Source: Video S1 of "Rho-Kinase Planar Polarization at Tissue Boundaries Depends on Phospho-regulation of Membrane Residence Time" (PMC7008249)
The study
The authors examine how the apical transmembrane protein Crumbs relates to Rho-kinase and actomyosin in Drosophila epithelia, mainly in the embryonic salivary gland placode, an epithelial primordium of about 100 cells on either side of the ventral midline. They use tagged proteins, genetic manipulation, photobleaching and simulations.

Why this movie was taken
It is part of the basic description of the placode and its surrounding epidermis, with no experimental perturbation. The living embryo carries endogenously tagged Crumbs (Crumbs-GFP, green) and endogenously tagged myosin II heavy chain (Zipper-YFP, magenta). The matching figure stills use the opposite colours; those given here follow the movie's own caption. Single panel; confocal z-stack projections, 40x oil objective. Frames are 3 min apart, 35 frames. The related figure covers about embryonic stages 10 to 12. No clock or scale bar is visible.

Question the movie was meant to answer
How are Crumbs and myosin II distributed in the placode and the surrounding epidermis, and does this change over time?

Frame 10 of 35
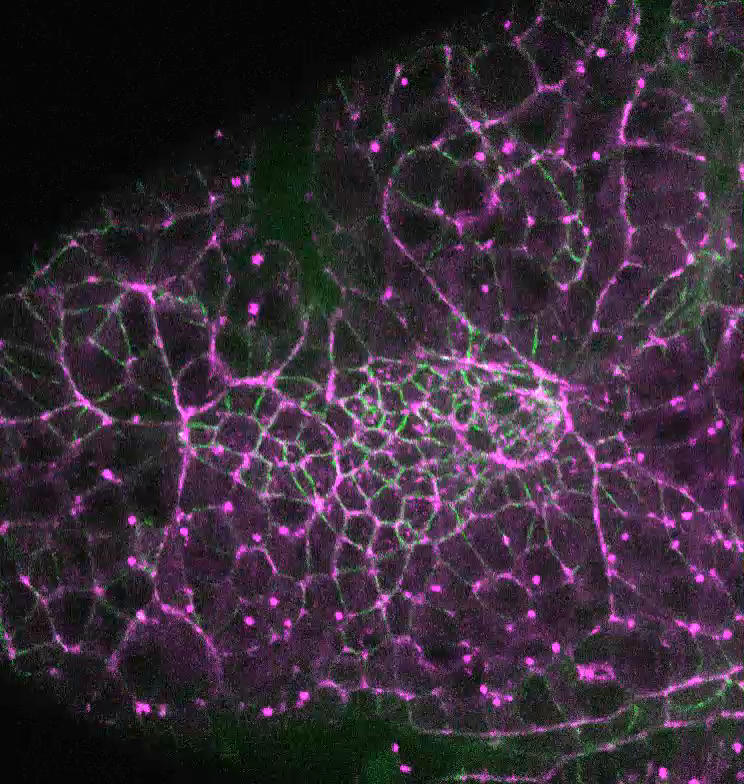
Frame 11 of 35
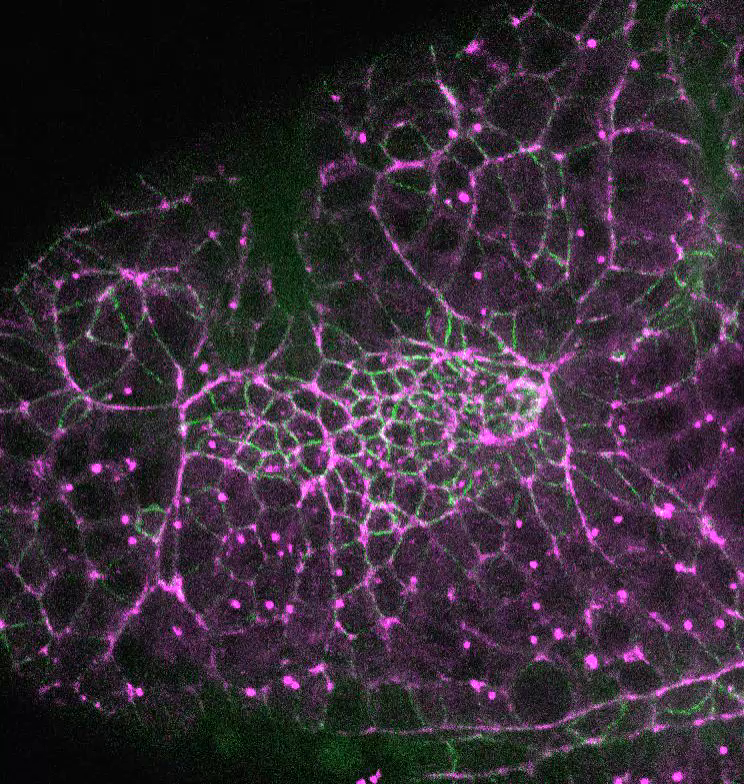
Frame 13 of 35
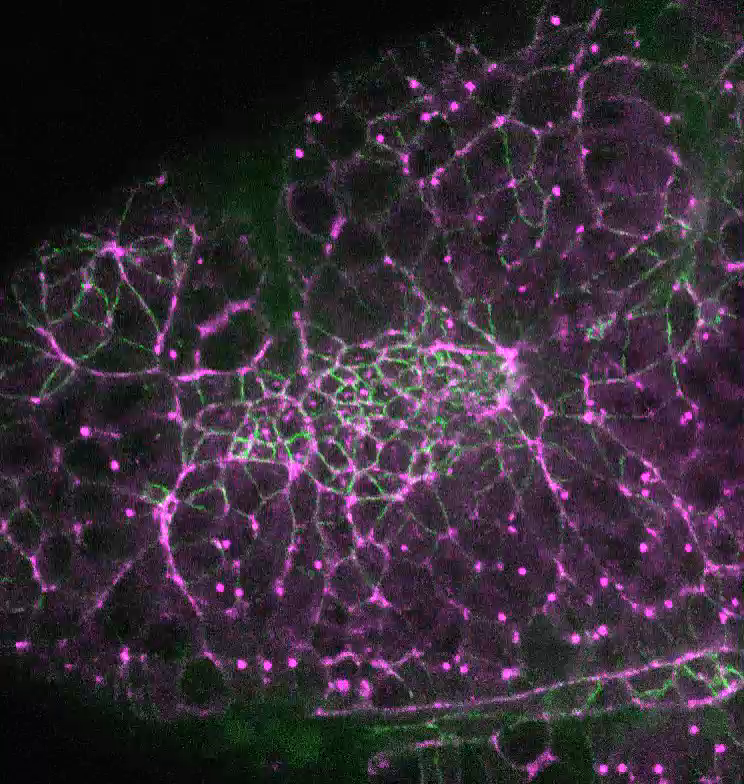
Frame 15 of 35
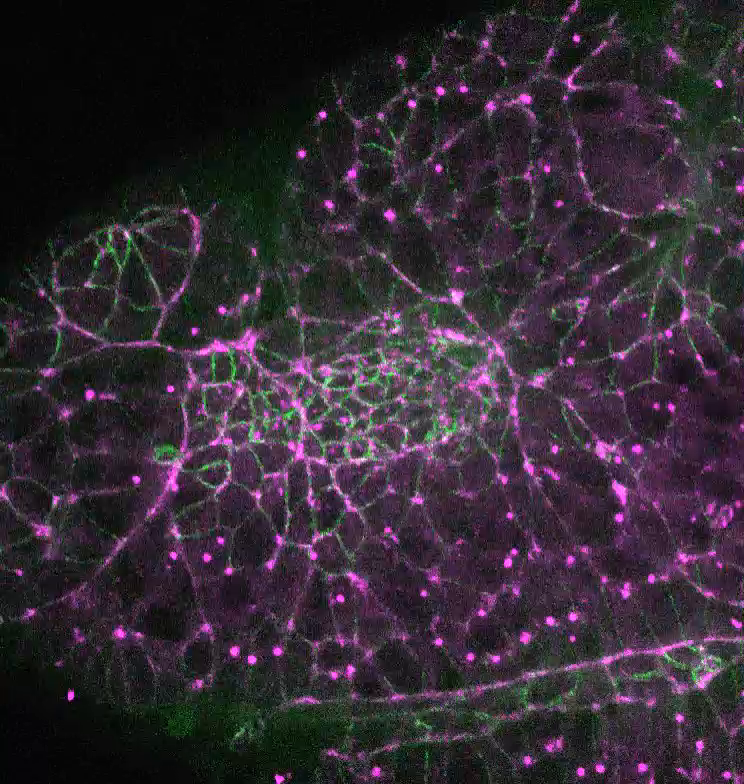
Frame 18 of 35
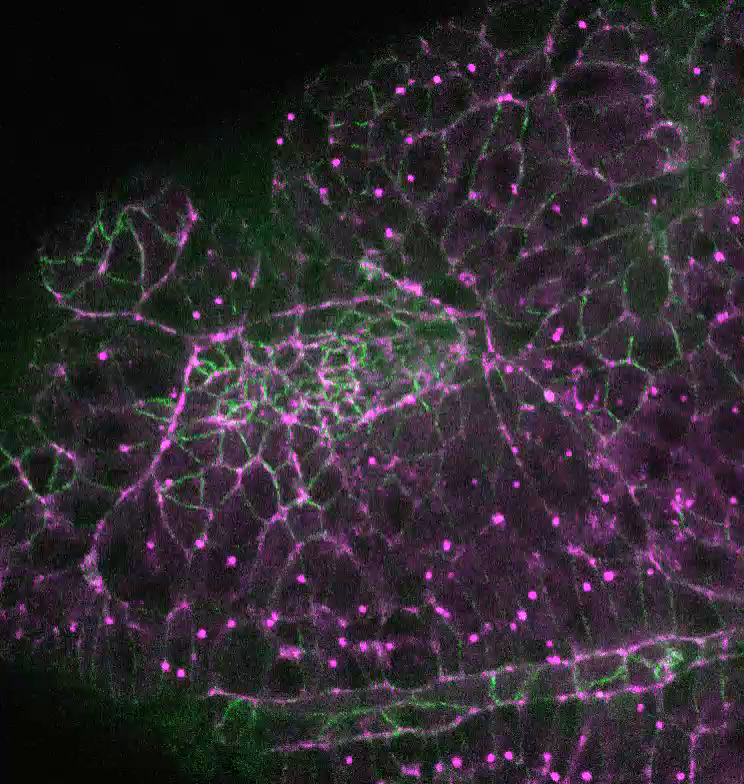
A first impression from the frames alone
A small round group of epidermal cells outside the placode repeats its layout: myosin around the perimeter, Crumbs-rich spokes inside. Frames: a rounded group of a few cells is outlined by a strong, scalloped myosin line, while the short junctions inside it are Crumbs-rich and myosin-poor, most clearly at frames 13-20. Its perimeter joins the outward cable that reaches the placode corner. Inference: complementary Crumbs and myosin patterning may be a general way to bound small epithelial groups, here probably in a head segment lobe, rather than a placode-specific feature. The notes do not describe it.

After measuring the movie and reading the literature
Head cell cluster ringed by myosin, Crumbs inside
In one fly embryo, a small cluster of head skin cells beside the salivary gland primordium is edged by a myosin-rich line, while the contacts inside it carry more Crumbs and less myosin than that edge, a weaker version of the pattern at the gland's border.

What could not be tested comes first: one embryo, one steeply viewed group, no fate marker, no perturbation and no z data. The two other movies are single-colour bleaching clips.

Within that limit the first reader's layout is real. In frames 13-20 an arc of strong myosin bounds several large head cells whose inner contacts converge like spokes. In 6 of 6 traced frames the perimeter has more myosin than the inner contacts (90 versus 38) and a lower Crumbs-to-myosin ratio. Raw green does not differ, but GFP and YFP overlap; after a correction from 198 myosin puncta, Crumbs is lower on the perimeter in 6 of 6 frames (21 versus 39). The placode border measured the same way gives 11 and 60, so the head pattern has the same sign and is weaker. In four frames fewer than 1% of the same outlines placed elsewhere match the inside-to-edge ratio, though up to 11% match the Crumbs difference alone, and the outline was chosen by eye.

Several results narrow the claim. Perimeter Crumbs is close to that of ordinary head contacts outside the group (21 versus 25), so what stands out is high border myosin with raised inner Crumbs, not a depleted border. Inner Crumbs exceeds outside in 5 of 6 frames, reversing in frame 14. Inner myosin equals outside by hand but is lower in the automatic data. One contact, the only one followed, is a strong myosin border in frames 8-11, lies inside the group by 13-14 and is Crumbs-rich by 19-20, with a pause at 17-18. I did not make a full cell track, so its identity is my reading.

The likeliest explanation is a modest Crumbs step coinciding with a myosin cable joined to the placode's. A segmental or groove cable with incidental Crumbs levels is a serious rival, and tilt may contribute. Dividing neighbours may sharpen the contrast. Nothing shows that Crumbs places the myosin.

That the layout extends beyond the placode is not new. The paper shows complementary Rok and Crumbs at four other boundaries, says Crumbs steps across the epidermis tend to be accompanied by actomyosin, and Fig. S1 shows part of these arcs without comment. Zasp52 work describes ventral anterior cables at head involution (PMC10112930). What is left is one undescribed cluster and one possibly switching contact; an unavailable 2013 review may cover the region.

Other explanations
(a) A segment/parasegment or lobe-groove myosin cable, Crumbs low there only incidentally: about 32%. For: PS2-flanking cables persist near here (PMC3562440); the right edge lies along the groove; perimeter Crumbs is near the ordinary outside level; dorsal epidermal segments show weak myosin-Crumbs anticorrelation anyway (rho -0.13 to -0.46, 4 frames). Against: inner Crumbs is above outside in 5 of 6 traced frames; few random outlines match the ratio.
(b) Tilt/projection at the embryo edge as the whole cause: about 12%. For: the group sits at the limb, inner Crumbs looks brightest towards it, and apical Crumbs and deeper myosin can project apart on a slope. Against: the bottom arc, continuous with flatter tissue, keeps its low ratio in all 7 frames traced. Not directly tested; there is no z data. The first reader's refuter (same ratio inside and outside) is not met by hand (+0.44 versus 0.01) but was not tested flat-on.
(c) Converging rosette or sensory/ingressing cluster: about 7%, could coexist. For: spokes meet at a myosin node in frames 11-14. Against: no ingression seen before it leaves view.
(d) Mitotic neighbours: about 4% alone. Rounded dark cells and a cytokinetic bar lie beside the group and may exaggerate the contrast with outside.
(e) Spectral bleed-through: adds green to the perimeter, so it cannot create the effect; over-correction could enlarge it, but the uncorrected ratio has the same sign in 6 of 6 frames.

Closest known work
Nearest: PMC7008249 (source, opened): the same rule at named boundaries and as a remark for the embryonic epidermis. Left as new: only this particular head cluster, and the single contact that appears to change type.
PMC3562440 (passages opened): Crumbs anisotropy positions the placode cable, derived from retained PS2 cables; no head group in the passages read.
PMC10112930 (Zasp52, passages opened): large ventral anterior cables forming a network at the start of head involution, around pharyngeal ridges and duct cells; later stage, no Crumbs complementarity in the passages read.
PMC12448320 (2025 review, passages opened): placode and spiracle cables, Crumbs step for the placode; no head cluster in the passages read.
PMC3605435 (passages opened): head epidermis depends specially on Crumbs, by FRAP; no myosin pattern.
PMC5964650, PMC6302072 (abstracts only): parasegment-boundary actomyosin, folds and divisions.
Röper 2013, cited for the epidermis-wide rule, was not available (search in a check did not return it; a check tried an id from memory and failed), so it may already show this region.

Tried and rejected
Raw green as a Crumbs readout: fails to separate perimeter from inner; replaced by a puncta-based correction. Channel misregistration: none found. First automatic runs crashed or returned nothing; replaced by a check. Bottom-arc traces at frames 9-10 were misrouted and that at 11 is doubtful; all three ignored. 'Inner contacts are myosin-poor' in absolute terms: not settled, since hand traces say equal to outside contacts and automatic segments say lower. 'Perimeter is Crumbs-depleted' relative to outside epidermis: not supported. Late Crumbs-bright patch at frames 28-35 by the outward cable: not counted as a second instance, as it is not ringed by myosin. FRAP movies: too small a field, no Crumbs channel.

